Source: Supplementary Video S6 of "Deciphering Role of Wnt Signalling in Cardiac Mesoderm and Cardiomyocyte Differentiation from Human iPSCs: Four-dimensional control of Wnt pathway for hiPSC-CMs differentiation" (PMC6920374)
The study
The authors differentiate human induced pluripotent stem cells (iPSCs) into cardiomyocytes with small molecules. CHIR99021, which activates Wnt signalling, is given at a starting dose for 24 h and then at a lower or zero maintenance dose for 48 h; the Wnt inhibitor IWR1 follows for 48 h. They vary the doses in flat monolayers and in suspension culture.

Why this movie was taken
It is part of the test of the protocol in suspension. Undifferentiated iPSCs formed floating spheroids in low-binding plates for 3 days before CHIR99021 was added. The movie shows cardiomyocytes differentiated in suspension, in one transmitted-light view with no fluorescent marker. The supplement lists 40x magnification (a companion movie is listed at 10x). The iPSC line, CHIR99021 doses, day of filming, frame interval and scale are not stated for this movie; there is no printed clock or scale bar.

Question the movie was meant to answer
Do the cell aggregates show any activity of their own after differentiation, and if so, where and with what timing?

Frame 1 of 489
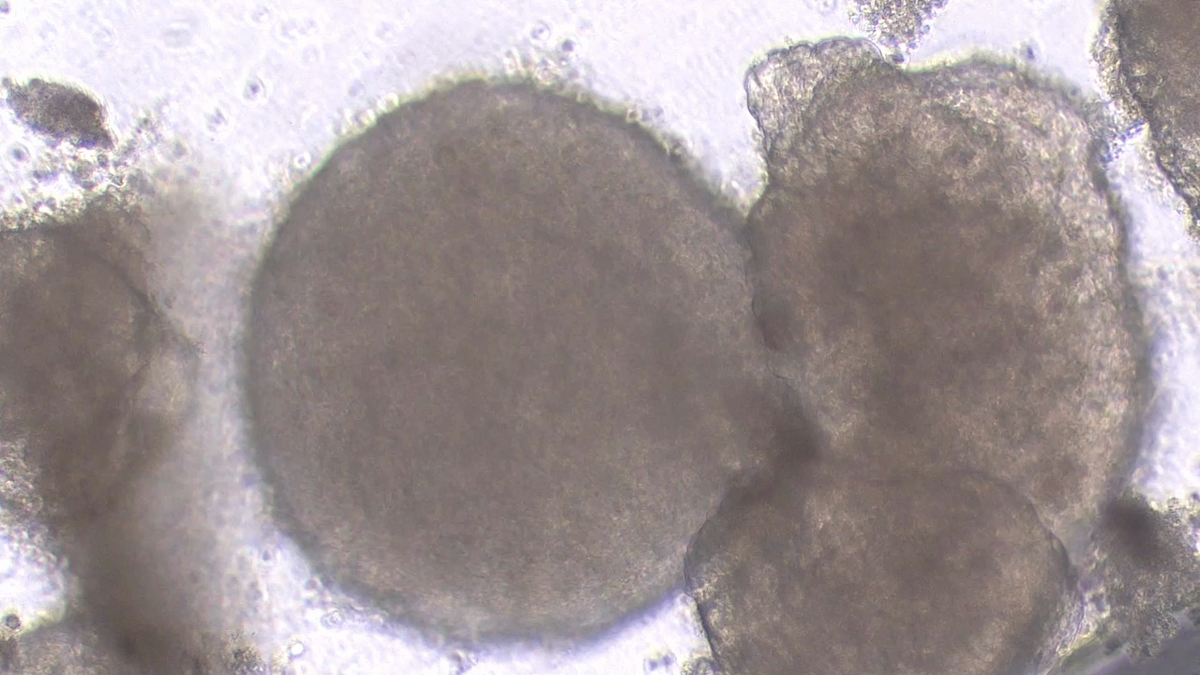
These floating aggregates are human iPSC spheroids that have been steered toward heart muscle. CHIR99021 blocks GSK3, so β-catenin accumulates and pushes cells into mesoderm; IWR1 then stabilises Axin and shuts Wnt signalling down, which favours cardiac fate. In other work, the resulting immature cardiomyocytes fire spontaneously. Each action potential admits calcium, the sarcoplasmic reticulum releases more, sarcomeres shorten, and gap junctions carry the excitation to neighbours, so a coupled tissue twitches as one with no nerve or external pacing. The movie asks whether these aggregates do this, which of them, and whether in step.

At this moment the cells are packed into compact, multilayered tissue, thick enough to block much of the light and hide individual cells. One large spheroid has kept a smooth, nearly circular outline, as cohesive tissue does under its own surface tension. It abuts a lobed, irregular partner with a thinner, more translucent margin; the lobes have probably arisen by incomplete fusion of several spheroids, though uneven growth could also produce them. Loose cells and fragments nearby are probably shed or dying. Cardiac identity and contraction cannot be read from one still, and touching aggregates could also drag one another passively, so rhythm and local shortening will be the tests.

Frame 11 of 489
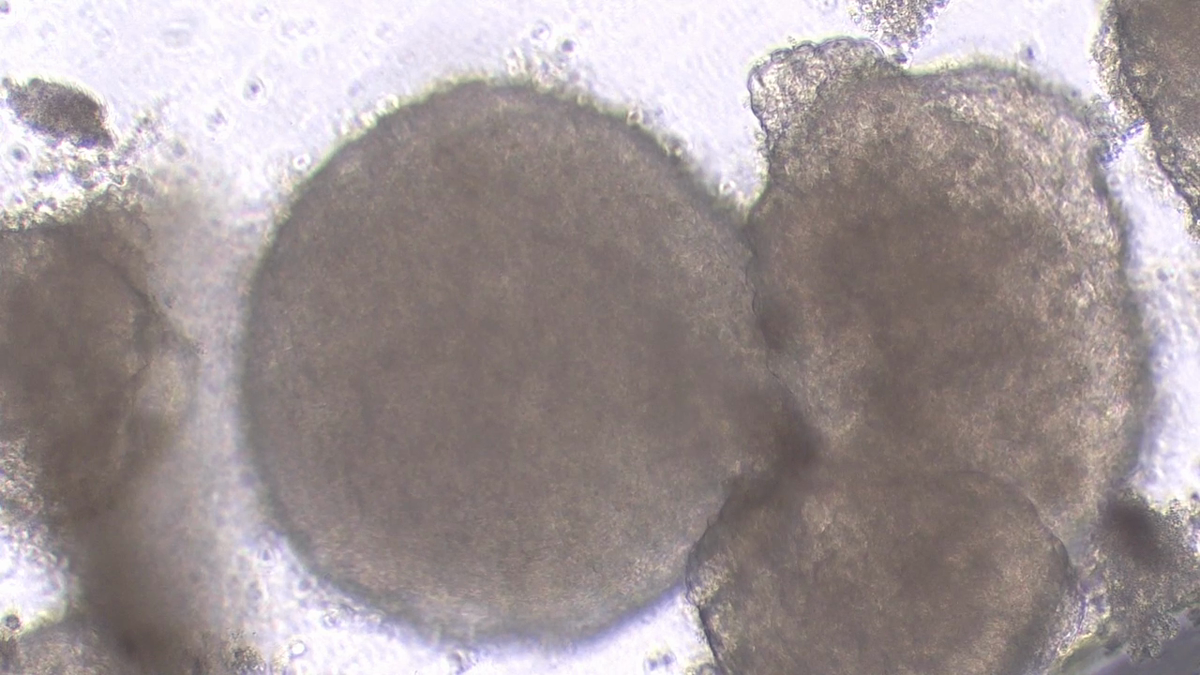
The aggregates are already moving, and the lobed partner moves more than the round spheroid, though this is not yet a recognisable beat. The partner's upper and far margins sink, and the edge of its lower lobe slides back away from the contact. The round spheroid waits about five frames, then its free flank, on the side away from its partner, begins to creep outward. Specks in the open medium stay put, which argues against a stage shift and suggests that the tissue itself is being strained, though slight rocking of the spheroids could contribute.

If cardiomyocytes are responsible, this could be one phase of a shortening–relaxation cycle: cells shorten as calcium lets myosin pull on actin, and elastic tissue recoils when calcium is cleared. I cannot tell which phase this is, or which aggregate is driving it, because the two bodies touch. A return to the starting shape, then repetition, would be the deciding evidence.

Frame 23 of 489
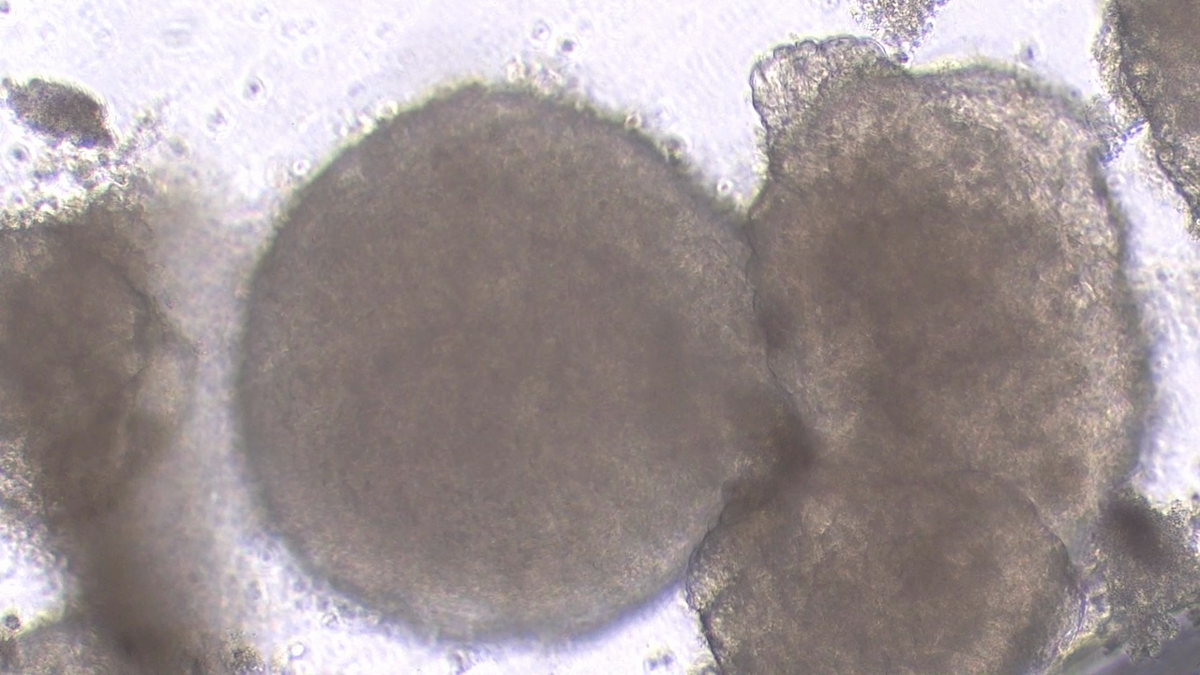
The round spheroid changes shape steadily through this interval, which looks like tissue building toward the peak of a contraction, not a completed beat or a pause. Its crown sinks while its free flank bulges outward, and neither movement stops by frame 23. Shortening along one axis with widening along the other is what nearly incompressible tissue does when some of its cells shorten. Nothing touches the crown, so a simple sideways push from the partner does not explain its descent, although a roll could contribute.

The lobed partner goes on sinking until about frame 20, then its upper margin and the bud beside the spheroid start back up within a few frames. That could be the beginning of its relaxation, as SERCA and the sodium–calcium exchanger clear calcium. Across the gap, the aggregate facing the free flank and the loose clump attached to it also shift, while specks in the open medium stay put. I see no full cycle yet, so rhythm and synchrony remain open.

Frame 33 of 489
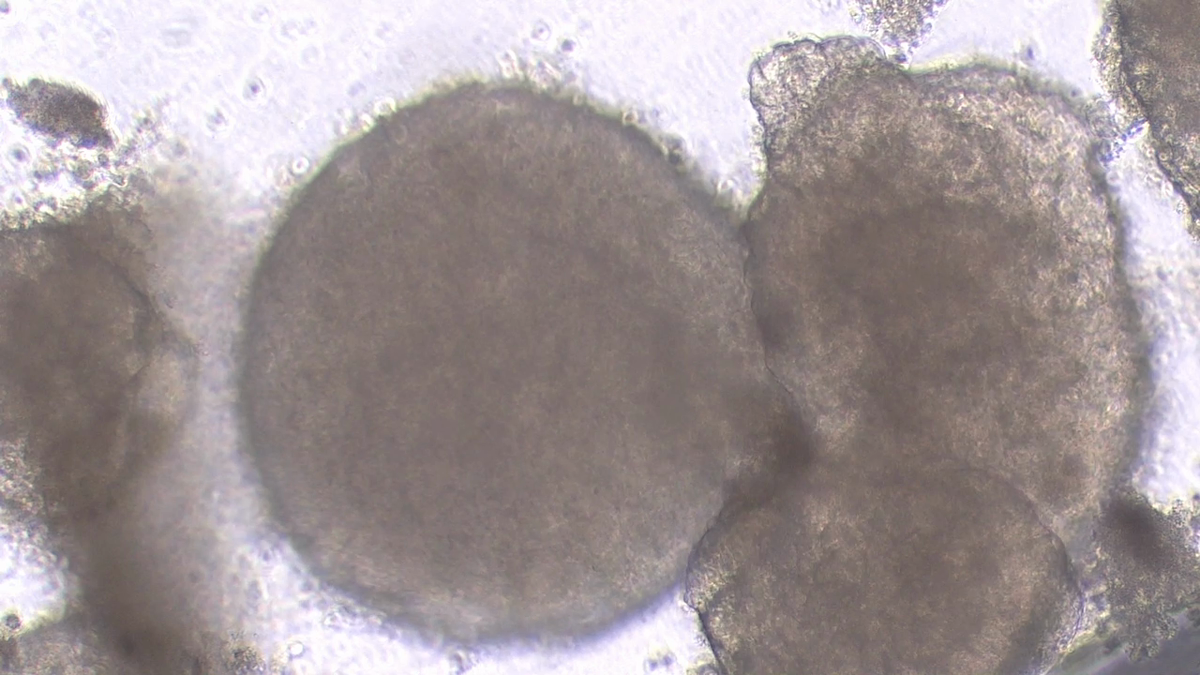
The lobed partner relaxes and the round spheroid follows it, so this interval shows the recovery half of a probable beat. The partner's upper margin and bud have sprung most of the way up by about frame 26, pause, then settle further from about frame 29 on. The round spheroid is still bulging while its partner lets go. Its free flank is farthest out at about frames 26–27, then draws in by more than half of its excursion, and its crown rises again, by frame 33.

A quick recovery after a sustained deformation fits cardiomyocytes clearing calcium, cross-bridges detaching and elastic tissue recoiling. The spheroid peaks after the partner has started to release, so it is not simply held out by its partner's push; its own cells may be shortening later. The aggregate across the gap is also drifting back. A second cycle is needed to show that these movements recur.

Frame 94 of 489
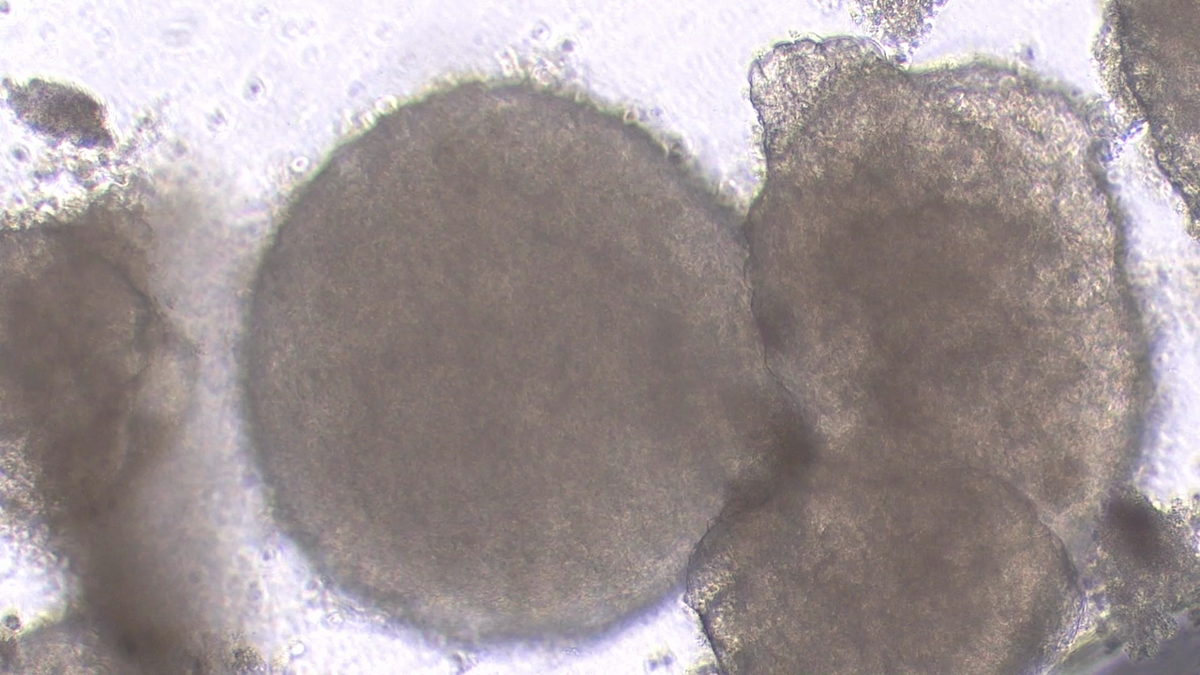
The lobed partner and the round spheroid finish recovering and then rest, so the cardiomyocytes in both are probably relaxed, with calcium low and cross-bridges detached. The spheroid's free flank keeps drawing in and its crown keeps rising, mostly by about frame 50, with a slow tail like viscoelastic settling. The partner is still from about frame 40.

While these two rest, the aggregate across the gap starts a movement of its own. It had returned to its resting shape by about frame 45. From about frame 85 its tissue shifts again, and the clump of loose cells on its upper margin is carried toward the round spheroid. Specks in the open medium do not move, and neither of the touching pair has started. This aggregate therefore probably beats from its own pacemaker. Its previous movement began at about frame 10, an interval of roughly 77 frames, though one interval does not establish a rhythm.

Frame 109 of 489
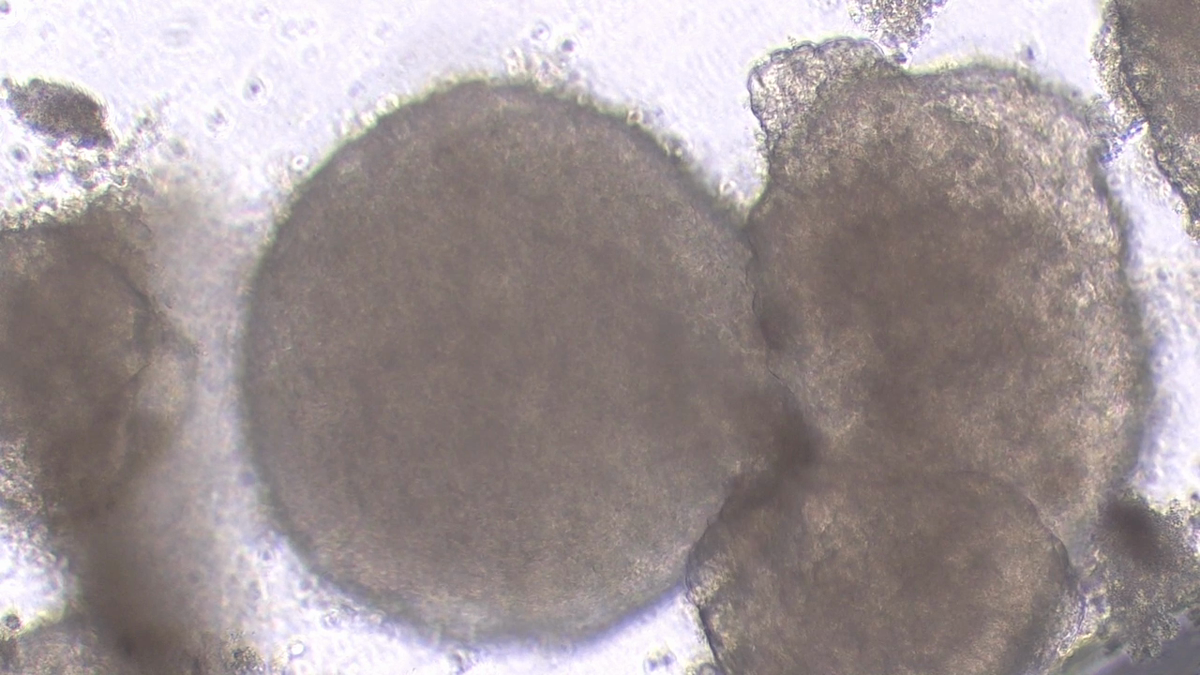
The lobed partner contracts abruptly after its rest, most likely because a spontaneous action potential releases calcium and its cardiomyocytes shorten together. It is still until about frame 98. By 103 the bud beside the round spheroid is pulled down and the edge of the lower lobe is pulled up toward it, shortening that side by about 2%. The upper margin rises briefly, then sinks as the far side of the tissue follows. By 109 the lower lobe is already sliding back while the far margin still descends, so the strain shifts across the partner and does not simply hold.

The round spheroid is first tugged slightly toward its partner. Its free flank then begins to bulge from about frame 105, and by 109 it has made only a fifth of the excursion seen earlier. The aggregate across the gap reaches its own peak at about frame 98, as the partner is only starting, and then recovers. That order points to separate excitation on the two sides of the gap.

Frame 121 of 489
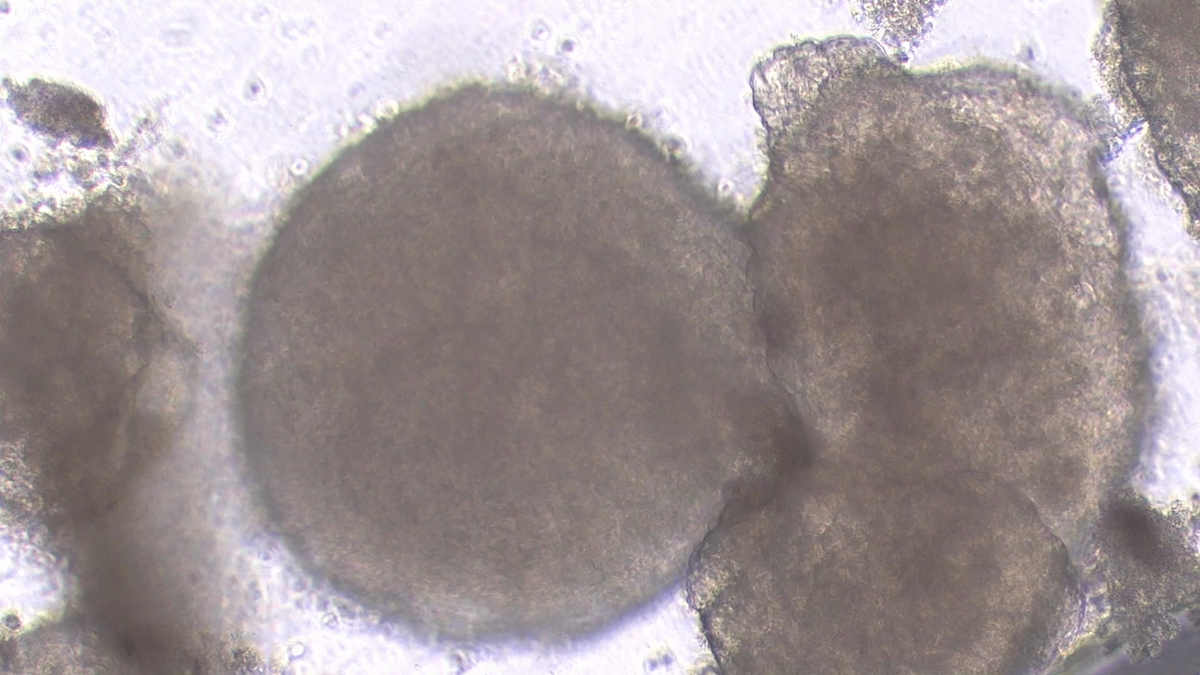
The round spheroid deforms progressively, repeating the change it made at frames 11–23 about 100 frames earlier. Its crown sinks and its free flank bulges outward throughout the interval, with no hold by frame 121. In the lobed partner, the far margin sinks to its lowest at about frame 118 and the lower lobe has lost its early upward displacement; by 121 the bud and upper margin are starting back up.

The same parts of the tissue moving in the same order after a long quiet gap are good evidence for a recurring beat, probably driven by spontaneous calcium transients in immature cardiomyocytes. One repeat does not prove a steady rhythm. The crown sinking while the flank bulges is a change of shape, as local shortening in the spheroid would produce. Its own cells are probably active, but its partner could still be deforming it through their contact. The aggregate across the gap has returned to rest, so it is out of step with both.

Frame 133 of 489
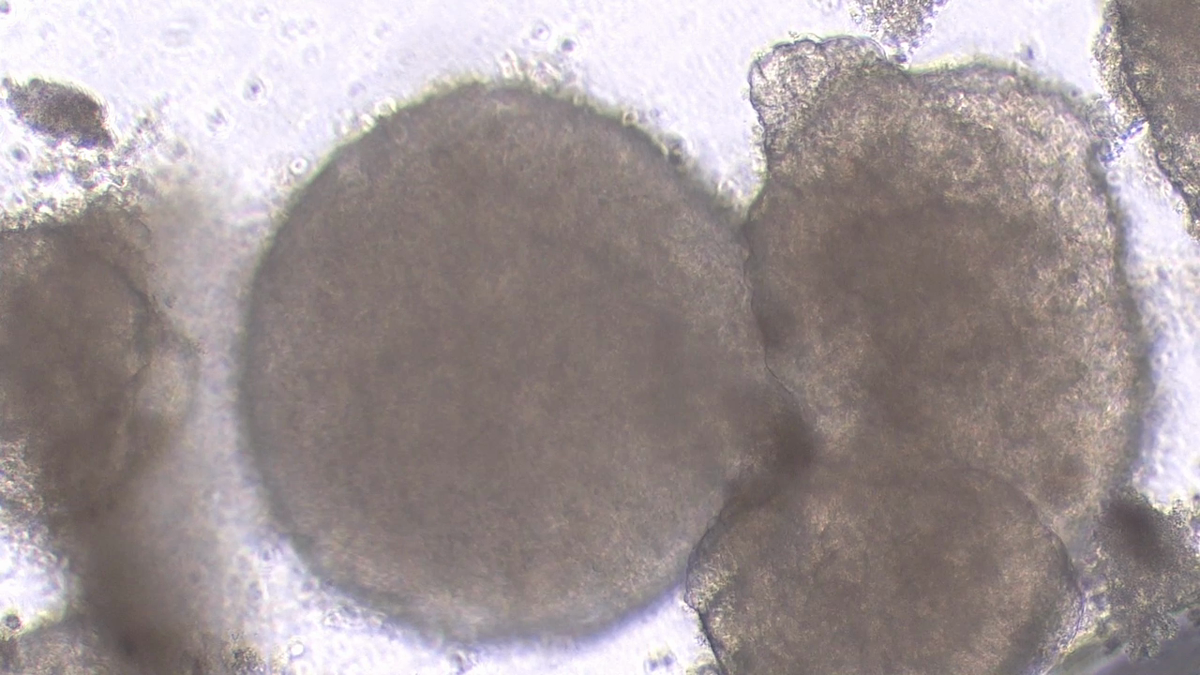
The lobed partner relaxes again in the same two steps as at frames 21–33, and the round spheroid follows. Its bud and upper margin spring up between about frames 121 and 125, pause, and settle the rest of the way by 133. The lower lobe's edge dips in the middle of this release and then returns. The round spheroid continues to bulge until about frame 126, after its partner has begun to let go. By 133 its free flank has come about half-way back and its crown has risen.

This is probably calcium being cleared and cross-bridges detaching, first in the partner and then in the spheroid. The repeated recovery strengthens the case for spontaneous cardiomyocyte beating over rolling or drift. The partner was active for roughly 30 frames, from about 99 to 133. A delay at release as well as at onset fits later excitation of the spheroid, though slow elastic recoil after the partner's release could also contribute.

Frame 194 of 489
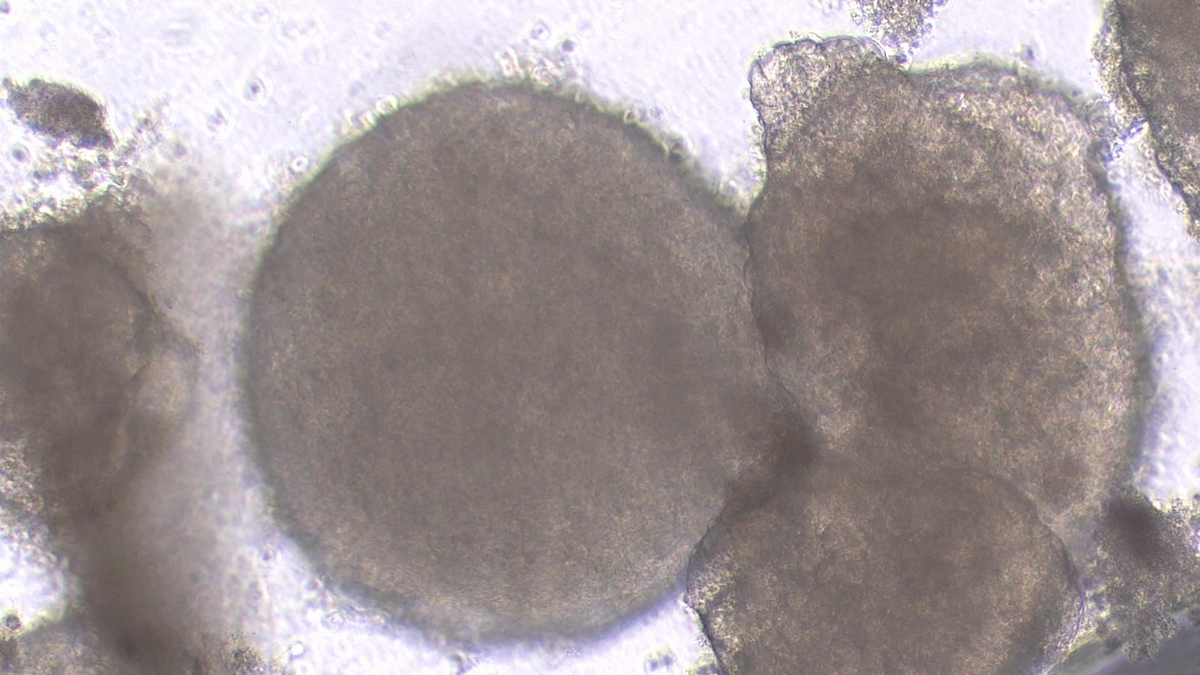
The round spheroid completes its return and then rests with its partner, so both are probably relaxed, with calcium low and pacemaker-like currents slowly bringing cells toward threshold. The spheroid's free flank draws in the rest of the way mostly within ten frames, then settles slowly. The lobed partner hardly moves.

This repeats the stretch from 33 to 94. The pair alternates between a shorter active state, with the flank out and the partner deformed, and a longer resting state, in a cycle of roughly 100 frames.

The aggregate across the gap keeps different time. From about frame 163 its tissue shifts, its attached clump is carried toward the round spheroid, and it recovers by about 190, all while the pair is still. Its strokes near frames 10, 87 and 166 are about 77 frames apart. A regular movement with no counterpart in its neighbours probably reflects its own pacemaker, and the open medium does not carry the beat across.

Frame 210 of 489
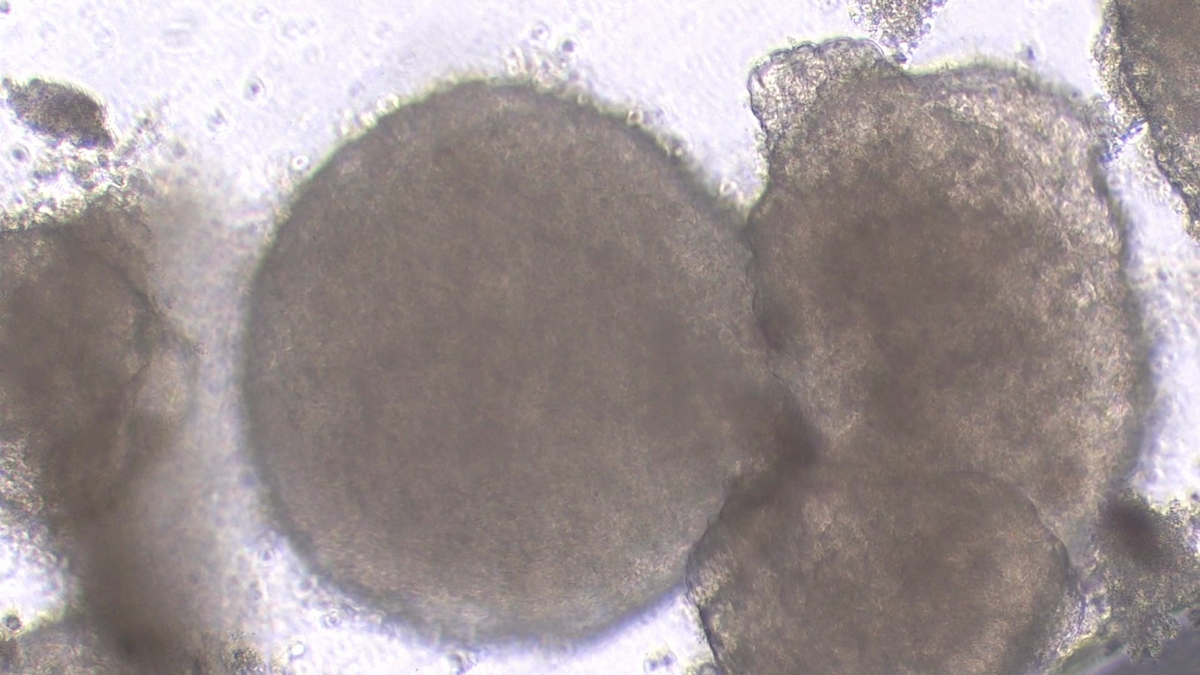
The lobed partner contracts again after its long rest, at about the time the previous cycle predicted. Its tissue is still to frame 197. By about 204 the bud and the lower lobe's edge have been drawn toward each other, shortening the side beside the round spheroid by about 2%, while the upper margin rises briefly. By 210 that margin has fallen back and is slightly lowered, the far side is sinking, and the lower lobe has given up about half of its displacement.

The similar stroke began at about frame 99, so the interval is close to 100 frames and supports a spontaneous cardiomyocyte rhythm over rolling. Two parts of one body approaching each other is local shortening, probably spread by gap junctions, and an outside push is unlikely to produce it. The strain moves on across the partner and does not hold in one shape. The round spheroid's free flank only begins to bulge by 210. The aggregate across the gap stays at rest, out of step.

